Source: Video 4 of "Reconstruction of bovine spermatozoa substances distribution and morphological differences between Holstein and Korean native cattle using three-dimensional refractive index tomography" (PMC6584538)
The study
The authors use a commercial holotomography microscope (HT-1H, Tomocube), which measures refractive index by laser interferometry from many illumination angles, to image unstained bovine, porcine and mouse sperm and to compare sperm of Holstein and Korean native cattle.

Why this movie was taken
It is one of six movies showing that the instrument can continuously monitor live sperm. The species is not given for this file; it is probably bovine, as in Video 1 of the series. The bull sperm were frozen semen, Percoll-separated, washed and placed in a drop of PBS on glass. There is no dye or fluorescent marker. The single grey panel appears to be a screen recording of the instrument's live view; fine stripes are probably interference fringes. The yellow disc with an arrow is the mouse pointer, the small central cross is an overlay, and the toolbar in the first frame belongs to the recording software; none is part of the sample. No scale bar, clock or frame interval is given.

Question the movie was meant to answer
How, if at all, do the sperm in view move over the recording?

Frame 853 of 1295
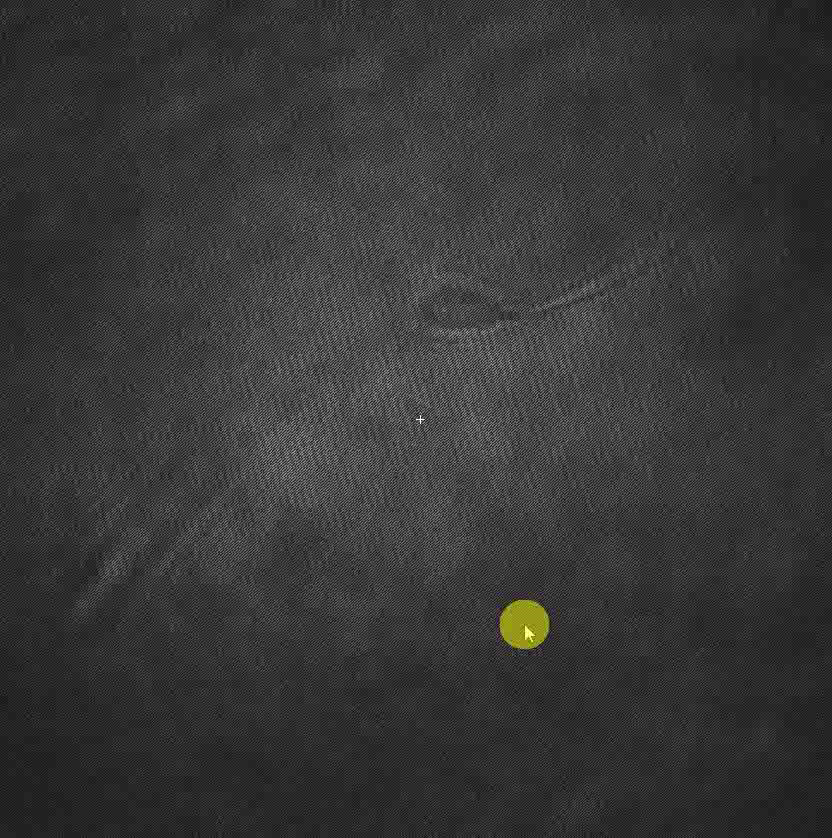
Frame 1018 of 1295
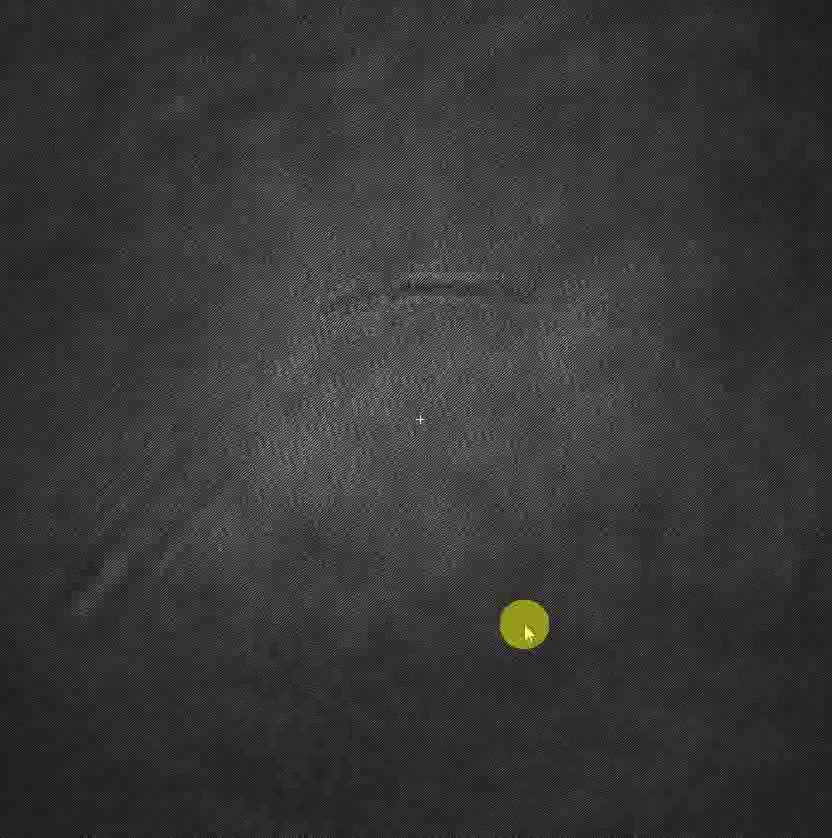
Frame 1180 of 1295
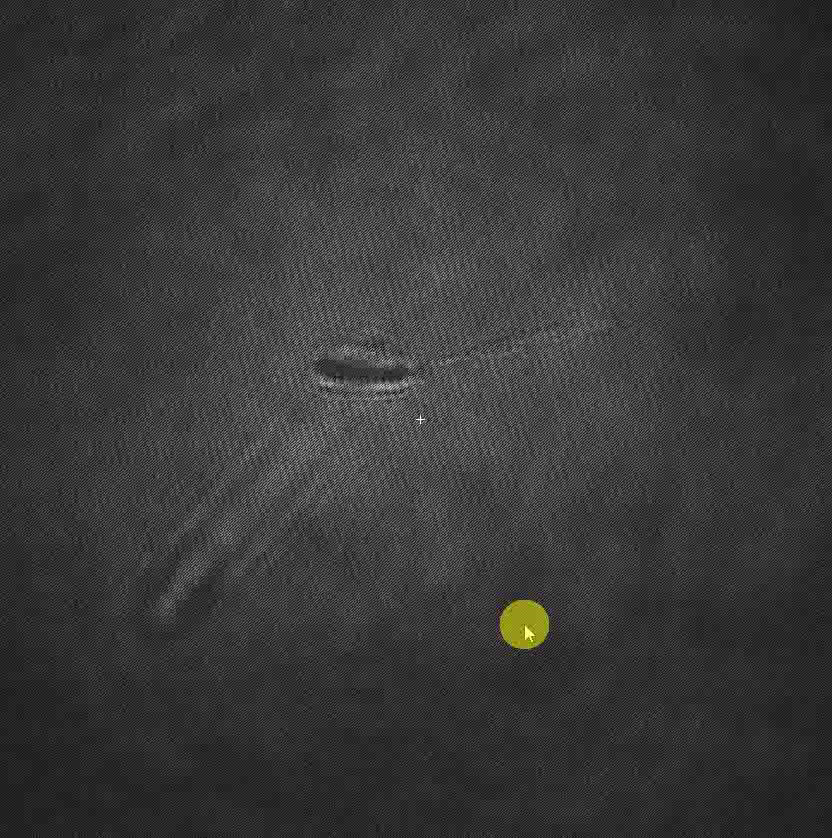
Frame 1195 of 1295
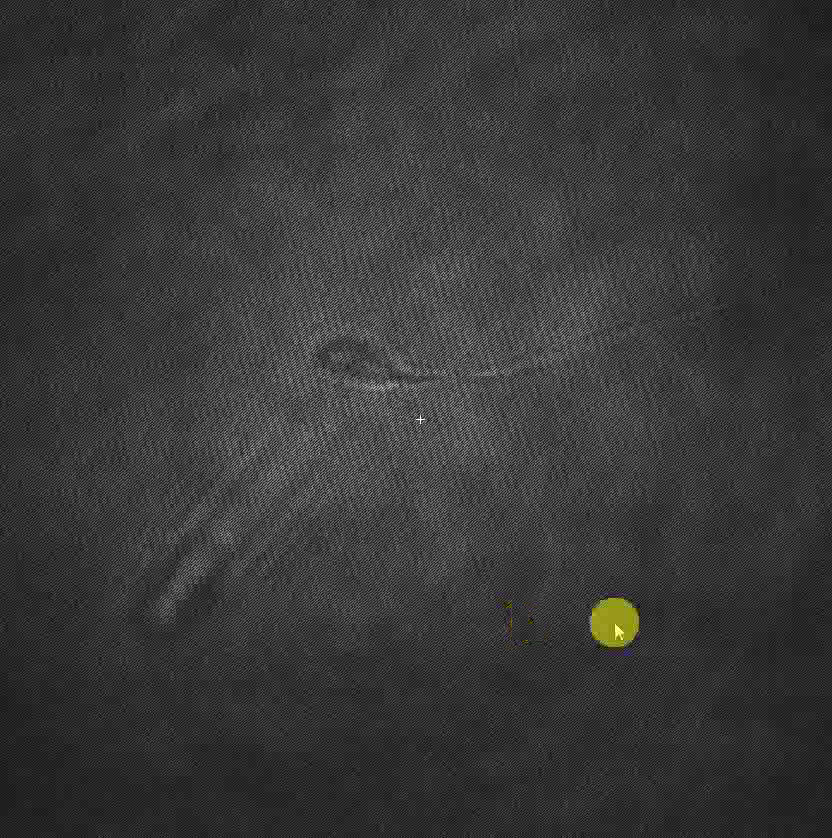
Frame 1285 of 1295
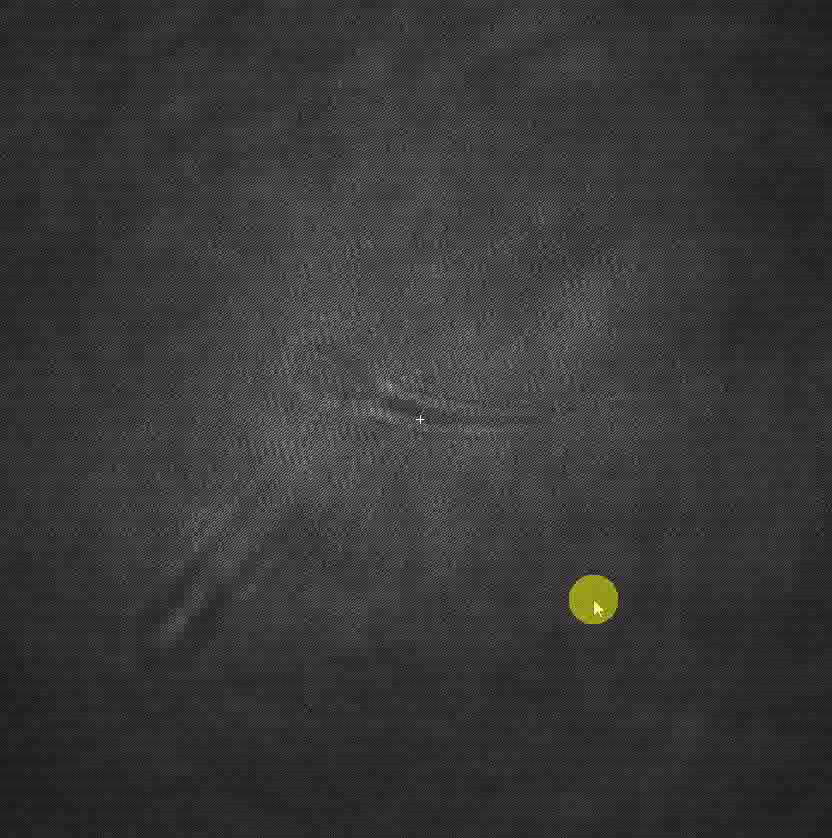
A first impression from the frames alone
The slow cell makes a sustained head-first creep of roughly two and a half to three head lengths while it rolls, like a very slow screw. Seen: by eye on the contact sheets, the separation between the two heads along the mid-field cell's heading shrinks in almost every sampled frame from 739 to 1285, through several stage jumps that move both cells. The total is larger than the single head-length steps given in the notes. Against the earlier edge body (28-259), the head also appears to shift headward by roughly half a head length or a little more. At about 20 frames per second, the later creep is near a tenth of a head length per second, with about three half-turns in the same time. Inference: two stuck references at different times and the same head-first direction fit weak propulsion coupled to rotation, so the cell may be a slow swimmer and not an inert one. A steady local flow along this direction could produce the same drift. The head centre also shifts in appearance with roll and focus, so the distance is approximate.

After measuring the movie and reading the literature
A feeble sperm creeps forward while slowly rolling
One weak sperm, probably a bull's, advances head first by about two and a half head lengths in some twenty seconds while rolling slowly; feeble swimming is the likeliest cause, but a slow liquid current was not ruled out.

What could not be tested comes first. This field has no free particle, so liquid flow was not measured, and only one slow cell was counted, always pointing roughly left. None of the five other movies opened shows a similar cell, and the spheres in three of them may be stuck, so they are no flow control.

The creep itself is real. The striped body at lower left holds its place within a few pixels between stage jumps, and those jumps move both cells. I read the junction of head and tail by hand on enlarged, background-subtracted frames and removed the jumps. From 784 to 1276 it moves 225 px, about 2.6 head lengths, leftward and slightly down. A 15 px reading error would add only about 9 px of scatter, and omitting the refocused frames leaves the slope unchanged. In the early part the edge body is fixed within 1 px from 28 to 112, and the junction advances about 0.4 head length.

With 19-27 frames per second and a 9 um head, the speed is about 1 um/s. Meanwhile the head swings and turns alternate faces, about three half-turns. The creep is not steady: it runs from almost zero to about 1 px per frame and nearly stops after 1216. Some of this may be the junction swinging or being misread on edge-on views.

The cause is inferred. Weak swimming with a three-dimensional beat would give both roll and head-first advance. Over the whole span the drift lies within about 5 degrees of the cell's mean heading. Against this, within each half-turn the two differ by 16 to 30 degrees. That weakens the case against flow, so I lowered swimming to about 65% and raised flow to about 27%. A screw with fixed advance per turn is not proven: 70-90 px in each of three half-turns is also what constant drift with constant rolling predicts.

The paper captions the file 'Movements of abnormal sperm with low vitality' and gives no measurement in what I read; Figs 1 and 2 show static morphology, and the other captions describe static tomography. Slow rolling with slow progress is already described for bull sperm in viscous fluid (PMC8387022). What remains is a measurement of one near-stalled cell: sound, but ordinary.

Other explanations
1) Slow local flow of about 1 um/s carrying a feeble or dead cell: about 27%. For: drift and heading disagree by 16-30 deg within each half-turn, the stuck reference says nothing about flow, the cell always points roughly left. Against: uneven speed, 0.02-1.07 px/frame, and a net path along the cell. 2) Apparent motion from roll, head shape, focus or stage: under 3% for the net advance, since it is far above the 9 px error; it may well explain the uneven speed and the wandering drift angle, because the neck itself swings as a curved cell rolls. 3) Gravity-driven glide of a tilted cell: about 3%; the cell is near the same focus before and after the 868-964 refocus, judged by eye. 4) Drag from passing swimmers: under 2%; they pass at about 808-832 and 940-988, when the creep was mostly slow. 5) A screw with fixed advance per turn: not shown and not excluded. About 70-90 px for each of three half-turns by hand, but steady drift with steady roll predicts the same.

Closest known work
Nearest opened: PMC8387022 (passages): bovine sperm; rolling accompanies progressive swimming, and in viscous medium sperm 'continue to swim progressively but slowly, with rolling occurring at lower frequency'. Same: slow roll with slow progress. Differs: viscous medium and a population; here one feeble cell in PBS. PMC6199306 (passages): 3D head spin and tracks of 524 bovine sperm; no near-stalled cell in the passages read. PMC4354980 (passages): mouse sperm, episodic rolling and episodic progress, slower rolling with slower beat; far faster. PMC11809349, PMC10729817, PMC6023239 and PMC9790903 were seen only as search openings. Left as new: only the numbers for one near-stalled cell.

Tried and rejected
Automatic energy-centroid and tip tracking (jumps between head and midpiece). Template matching between like roll phases (r 0.2-0.4). Reference-based tracking in 289-700 (no reference in view). Flow measurement (no free particle; spheres in Videos 2, 3 and 5 may be stuck). Drift-versus-heading test (mixed: 5 deg apart overall, 16-30 deg apart per half-turn). Fixed advance per turn (not separable from constant drift).

